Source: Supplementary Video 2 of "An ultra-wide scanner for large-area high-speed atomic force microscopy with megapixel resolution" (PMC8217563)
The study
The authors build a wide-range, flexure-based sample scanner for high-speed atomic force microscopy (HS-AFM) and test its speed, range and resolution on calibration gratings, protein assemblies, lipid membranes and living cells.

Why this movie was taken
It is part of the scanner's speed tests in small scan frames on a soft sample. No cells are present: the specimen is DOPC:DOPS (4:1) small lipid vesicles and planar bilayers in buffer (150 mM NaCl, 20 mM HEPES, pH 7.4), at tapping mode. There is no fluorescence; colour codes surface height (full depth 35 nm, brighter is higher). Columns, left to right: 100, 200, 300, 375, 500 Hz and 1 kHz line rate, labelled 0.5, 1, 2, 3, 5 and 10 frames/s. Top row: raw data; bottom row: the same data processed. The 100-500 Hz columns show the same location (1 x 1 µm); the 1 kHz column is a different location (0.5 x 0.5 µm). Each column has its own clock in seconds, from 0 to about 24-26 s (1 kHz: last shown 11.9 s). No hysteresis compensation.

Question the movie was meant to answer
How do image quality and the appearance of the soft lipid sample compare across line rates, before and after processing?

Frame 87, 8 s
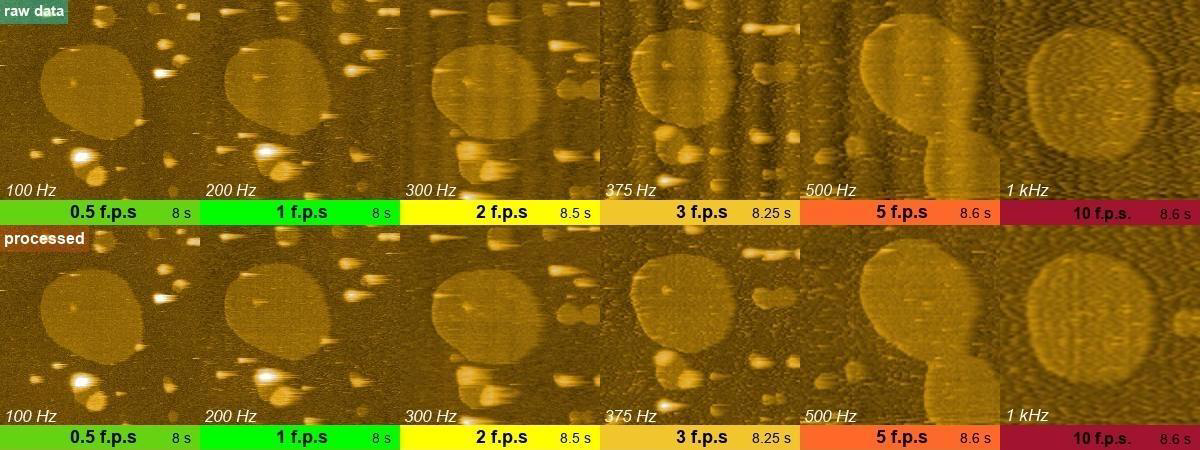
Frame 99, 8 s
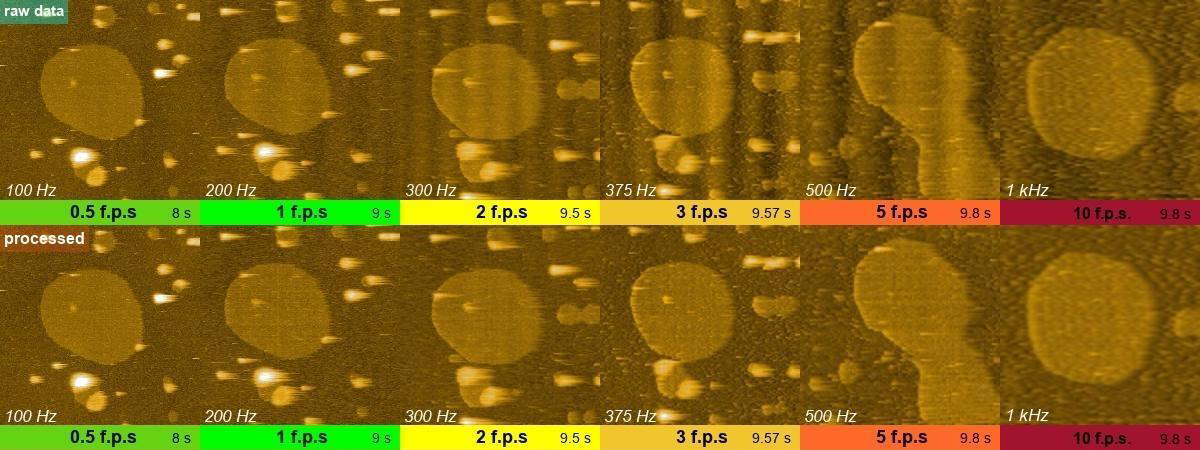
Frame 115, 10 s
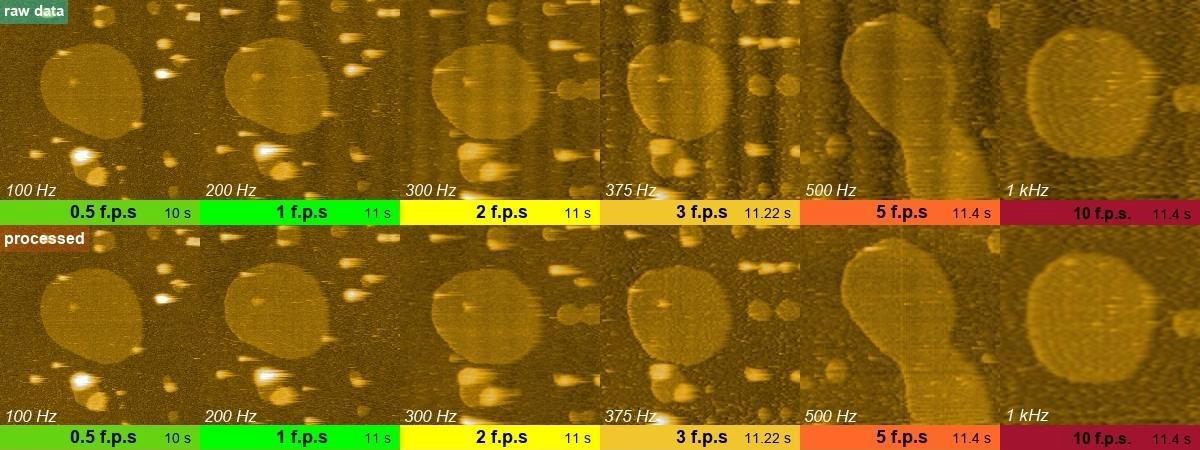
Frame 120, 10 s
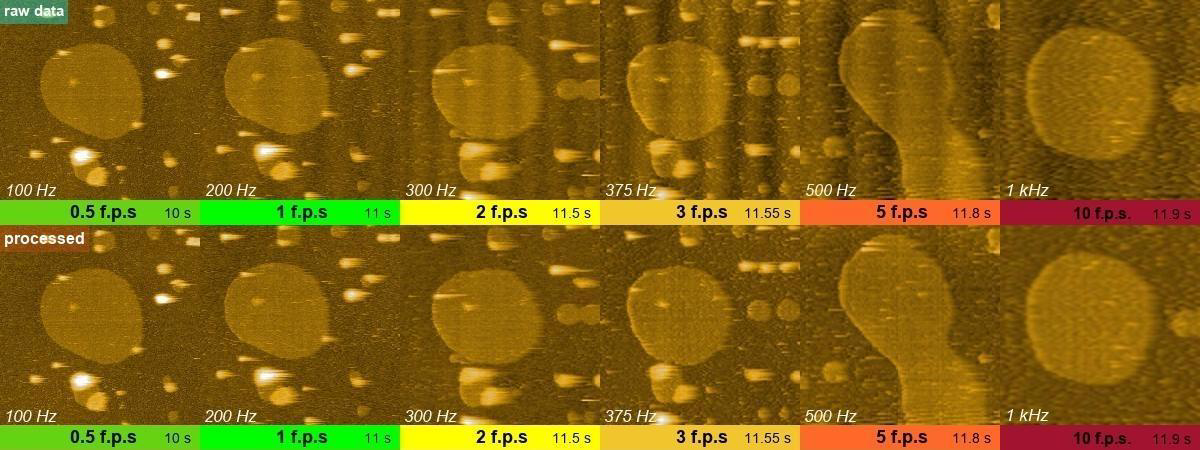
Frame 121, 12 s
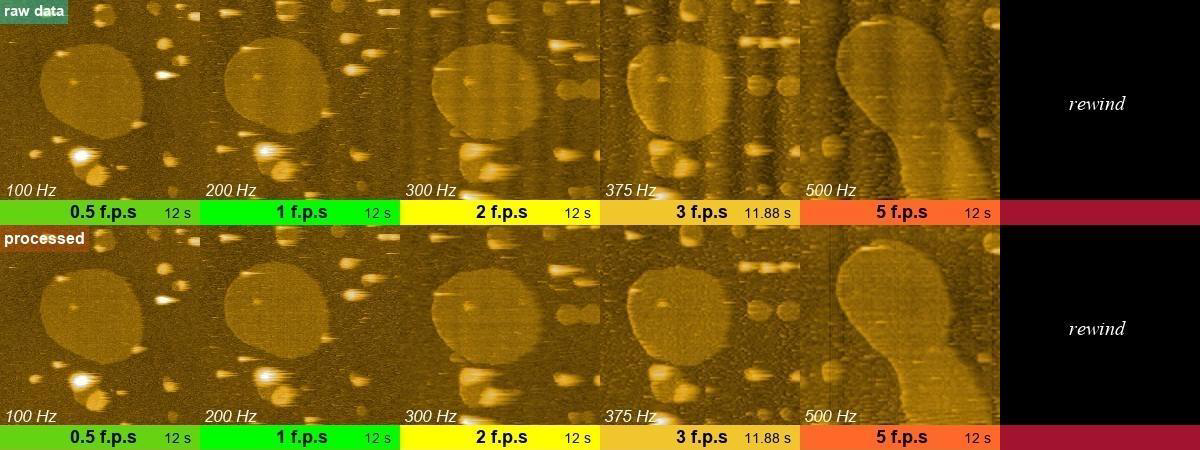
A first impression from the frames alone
Fused fluid bilayer stays tapered about 18 s after fusion. Frames: the neck widens quickly at first, then hardly at all while the field stands still, and the sheet is still non-circular at 25.8 s. Knowledge: DOPC:DOPS is fluid at room temperature, and edge tension favours a disc; a free sheet this small should round much faster. Inference: support drag or rim pinning, rather than lipid fluidity, sets the pace. Neck width against time could give a membrane-support friction estimate from label-free HS-AFM.

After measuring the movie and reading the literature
Merged membrane patches fill their neck only slowly
In the one merger filmed, the bridge between two flat lipid patches widened over many seconds while the far end of the visible patch barely moved, but whether the support or the scanning probe sets this pace was not tested.

What is missing comes first. This is one merger (1 of 1), half of the merged sheet lies outside the field, and scanning never stops. The cause of the pace is therefore untested.

Two flat lipid patches join at about 7.2-7.4 s in the 500 Hz column. The first reader noted that their bridge widens quickly, then hardly changes, and that the sheet stays tapered. The taper is seen to 25.8 s. The neck measures 164 nm at 7.8 s, 255 at 10 s, 309 at 14 s and 387 at 22-25 s. So the late phase is slow but not static: from 14 to 23 s the neck gains a quarter of its width, partly in a step when images become noisier. Raw data at the default threshold agree; at other thresholds they scatter, and one even declines.

Where does the outline move? Late on, only around the neck. The far rim moves with two separate bodies to within about a pixel, and the lobe width is steady from 12 s. Earlier, between 8 and 12 s, the lobe narrows by about 8% while the field drifts; lipid flow and scan stretch cannot be separated there.

Artefacts are serious in this movie. At 300 and 375 Hz, paired discs near the right edge are mirror copies made where the scanner turns. At 500 Hz a masked mirror test was not clean, but the apparent axis shifts as the sample drifts and expected copies of small bodies are absent, so a fold is unlikely to make the taper.

Does the support set the pace? It is the likeliest reading, about 55%. A free fluid sheet should round far faster (inference). A simulation with drag alone keeps the far ends nearly still, so the still rim fits drag without proving pinning. Patches in two slower columns keep non-circular outlines, but the 1 kHz patch is nearly circular, so this is not a general property. A friction value would be unsafe.

The main rival is the probe. The video legend already says that scan forces caused fusion of contiguous patches. The passages and figures seen give no kinetics. The nearest opened outside paper, PMC9097520, describes merging lipid patches and pinning by the substrate without a neck curve in the passages read. What is left as new is a single time course.

A wider field, repeated events, pauses in scanning and different supports would decide it.

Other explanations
1. Tip-driven kinetics (about 25%). FOR: the authors attribute the fusion to scan force above 375 lines/s; the step near 18.5 s comes with noisier images. AGAINST: the equally scanned far rim does not move after 12 s. Untested: no scan-off control.
2. Scan distortion or mirror fold as main cause of the taper (about 8%). FOR: no hysteresis compensation; true folds exist at 300 and 375 Hz (x about 183 and 176 px). A mirror test with the sheet masked still gives 0.65-0.83 at 500 Hz (375 Hz control 0.86-0.91), so this test does not clear the 500 Hz column. AGAINST: the 500 Hz axis is not fixed (177, then 153, 154, 150 px), unlike 176 px throughout at 375 Hz; both rims shift the same way in drift; an axis near 150-154 px would put copies of the right-hand bodies (x 181 and 195 px) on the sheet, and none is seen.
3. Feedback lag on the trailing edge (about 6%). FOR: blurred right edges, later noise. AGAINST: from 14 to 23 s the right rim at row 85 moves 145 to 146 px, but at rows 130 and 140 it moves 147 to 160 and 149 to 168 px.
4. Third patch or vesicle lipid outside the field (about 6%). FOR: lower lobe unseen; area above a fixed row rises from 0.272 to 0.287 um2. AGAINST: neck filling alone does this.

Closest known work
PMC9097520 (opened, passages) is the nearest outside the source: supported giant-vesicle patches on glass/PDMS; lipid patches merge, polymer patches keep a gap of about 100 nm; mentions substrate pinning. Same: merging of adjacent supported patches. Differs: larger patches, fluorescence and static AFM, no neck width against time in the passages read. PMC8217563 (opened): source, same event, tip force named as cause, no kinetics. PMC12735085 (opened, passages): POPC patches on mica with a peptide, no patch merging in the passages read. PMC5449048 and PMC9710609 (abstracts only). Left as new: one neck-width time course by HS-AFM. Ten searches of open titles and abstracts found none; older subscription literature was out of reach.

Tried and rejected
First isolated-patch segmentation picked vesicles, redone; 300 Hz still unstable. Neck minimum first ran to the row limit, redone relative to the sheet top. Template tracking replaced by centroids, checked against a second body. Pairs at 300/375 Hz rejected as second events: mirror folds. 'Lobe sides stay put' withdrawn for 8-12 s. Masked mirror test at 500 Hz was not clean. Stokes values printed in a check are wrong and corrected by hand. Early simulated necks are interface-limited. Fixed rim as proof of pinning and any friction value: rejected.

